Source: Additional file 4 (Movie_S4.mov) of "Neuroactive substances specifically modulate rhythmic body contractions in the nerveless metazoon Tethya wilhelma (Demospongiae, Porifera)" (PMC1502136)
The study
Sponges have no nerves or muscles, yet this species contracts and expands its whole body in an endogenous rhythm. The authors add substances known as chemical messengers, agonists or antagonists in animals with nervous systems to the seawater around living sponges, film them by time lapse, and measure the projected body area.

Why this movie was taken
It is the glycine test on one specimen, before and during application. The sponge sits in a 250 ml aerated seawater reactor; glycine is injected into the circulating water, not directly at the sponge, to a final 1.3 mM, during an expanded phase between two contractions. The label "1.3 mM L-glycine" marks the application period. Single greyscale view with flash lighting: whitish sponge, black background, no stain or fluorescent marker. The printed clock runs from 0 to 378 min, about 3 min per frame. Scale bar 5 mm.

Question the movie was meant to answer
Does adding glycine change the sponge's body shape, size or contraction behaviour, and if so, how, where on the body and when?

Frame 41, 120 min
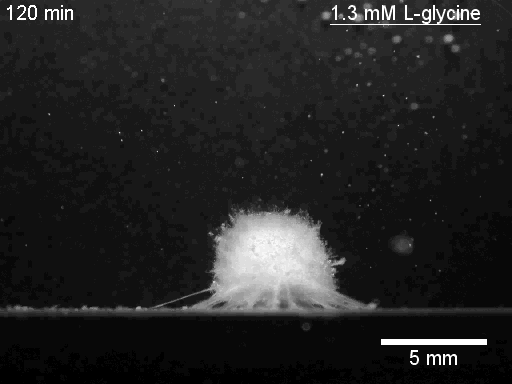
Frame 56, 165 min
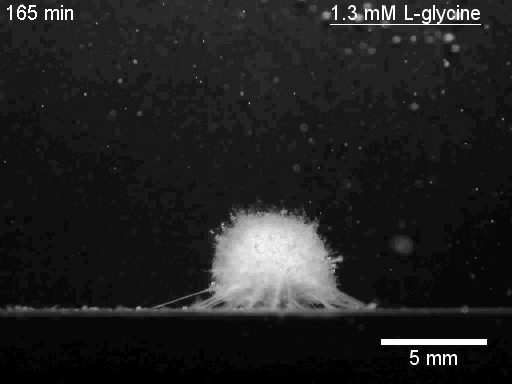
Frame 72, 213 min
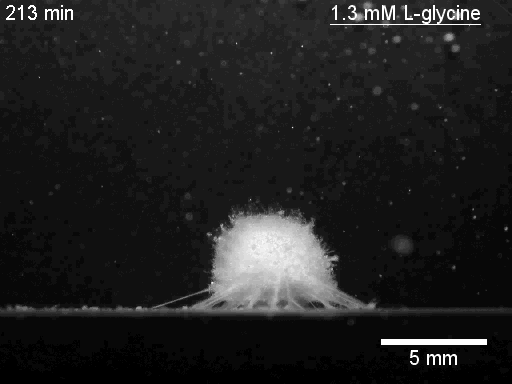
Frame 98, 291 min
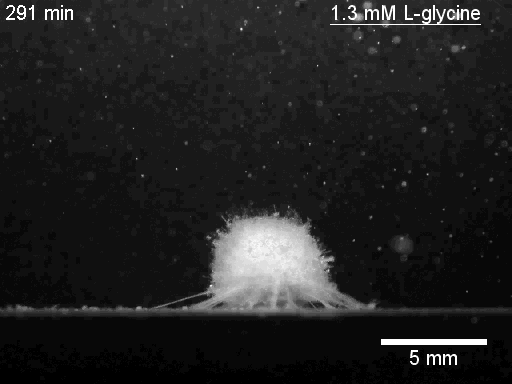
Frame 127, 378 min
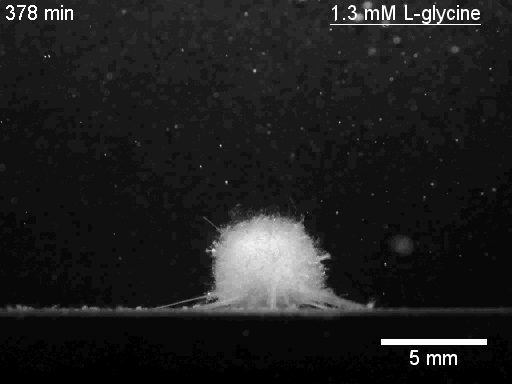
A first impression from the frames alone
The rhythm quickens gradually over five hours of glycine while contractions become shallower. Seen: minima near 87, 141, 189, 231, 271, 306 and 345 min give intervals of about 54, 48, 42, 40, 35 and 39 min, while the area lost falls from about 36% to 13%. The kymograph shows the same closely spaced, shallower teeth. Inference: the sponge does not jump to a new fixed rate, as simple constant activation of a receptor might predict. It drifts cycle by cycle, as if glycine slowly entered the tissue, a messenger accumulated, or the contractile cells lost a recovery period step by step. The last interval (39 after 35 min) hints at a floor near 35-40 min. Causation is not proven: one specimen, earlier cAMP exposure, no vehicle control or washout.

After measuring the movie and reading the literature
A sponge's rhythm quickens and weakens in glycine
In one filmed sponge, glycine roughly halved the time between body contractions by the first full cycle, then the rhythm quickened a little more and grew shallower; a second sponge plotted in the paper also quickened but did not grow shallower.

First, what cannot be settled. No opened movie besides this one contains glycine, no vehicle trace or filmed washout exists, and the count is one animal with six intervals. Cause and mechanism are untested.

Tethya wilhelma normally contracts fast, refills over about an hour and rests expanded. The reader saw this rhythm quicken and weaken through five hours of glycine. At the thresholds nearest the paper's own, intervals are 51, 48, 42, 39, 38 and 37 min and area lost falls from 31 to 9%. At higher thresholds shortening stops after the fourth interval, and at the highest the trend is not significant. The safe statement is shortening to 35-42 min, mostly over the first four intervals.

"Does not jump" is only partly right. Movie S7 is the same sponge: the first 24 frames here are its last 24. Its undrugged intervals were 99, 99 and 117 min. By the first full glycine cycle the interval is 51 min, so three quarters or more of the change has already happened.

Aligned cycles show where the time goes. Time near full expansion falls from 36-45 to 9-12 min in six of six glycine cycles. Early refilling is undiminished in three of six, then weakens. Contraction speed falls from about 300 to 194 px/min at once and later to about 95. Both halves of the body become shallower, with a small late loss of synchrony. I infer earlier triggering plus a slower weakening.

The second printed specimen, Fig. 4a, limits this. It quickens (73, 64, 58, 58, at least 69 min), but its contractions deepen. Its rest shortens gradually, about 34 to 15 min by hand reading. That goes against an immediate loss of rest as a rule and fits the reader's gradual idea better. So quickening is 2 of 2, attenuation 1 of 2, immediate loss of rest 1 of 2.

The shared frames expose another weakness: glycine came four hours after cAMP washout, following a 180-min gap and one full contraction. Carry-over is unlikely to cause quickening but could shape depth and drift. Simple ageing in the chamber is a weak explanation of quickening, since S1 does not quicken over 12 h, but fatigue could explain some attenuation.

The paper plots this curve in Fig. 4b and reports faster, attenuated contractions. The text does not discuss drift, lost rest or contraction speed. What is new is a reading of a published curve.

A long drug-free baseline, graded glycine, another amino acid, vehicle and washout would decide.

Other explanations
1. Slow entry or accumulation (reader): for, residual shortening here and gradual loss of the rest in Fig. 4a; against, 75-80% of the change by the first full cycle here. 0.25 as the main process, untested.
2. cAMP carry-over: frames 1-24 match S7 frames 241-264 pixel for pixel in the frames compared, and areas match in 24 of 24. Glycine came about 4 h after washout, after a small wash contraction, a 180-min gap and one full contraction. For, no settled rhythm had returned; against, the gap was longer, not shorter, and Fig. 4a also quickens (that animal's history is unknown). 0.1 as main cause of quickening; 0.35 as modifier of depth and drift.
3. Fatigue, fouling or deterioration: for, slower contraction and falling maxima; against, S1 shows no such weakening for most of 12 h (34-38%, last 30%) and Fig. 4a deepens. 0.3 for attenuation.
4. Injection or handling: the paper says seawater injection causes no contraction; no 5-h vehicle trace is shown. 0.05.
5. Segmentation or loss of synchrony as main cause of shallowness: 0.05; both halves lose depth.
6. Step followed by noise: disfavoured at thresholds 60-80, not excluded at 140, and Fig. 4a is non-monotonic. 0.25.

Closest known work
Nearest, opened: PMC1502136, the source. Same recording, curve, mean quickening and attenuation; left as new are only the split into step and drift, the loss of the rest with early refilling undiminished at first, slower contraction, and the overlap with the cAMP film. Its caffeine series (Fig. 3c, S3) is fast and shallow but irregular.
PMC11883242 (opened at search words): ATP and glutamate in Ephydatia; no glycine passage returned; evoked contractions.
PMC10133484 (opened at search words): glycine alters locomotion and suppresses feeding in placozoans; not a contraction rhythm.
PMC4237394 (opened at search words): contraction and canal anatomy in T. wilhelma; no glycine passage returned.
PMC7452734 (abstract only): temperature and osmolarity alter Hydra contraction; has nerves.
Nickel 2004 and Ellwanger 2007 are cited in these papers but were not opened.

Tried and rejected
Loss of left-right synchrony as main cause of shallowness: rejected, though a small late loss is present. Pure step: disfavoured at threshold 80 (linear AICc 22.9 v constant 27.7), undecided at 140. Exponential with a floor: six points cannot support it (AICc 47). An immediate loss of the rest as a general rule: tested on Fig. 4a by hand reading and not supported. Repeated frames within this film: none, but 24 frames are shared with S7. Literature searches found no account of drift in glycine.

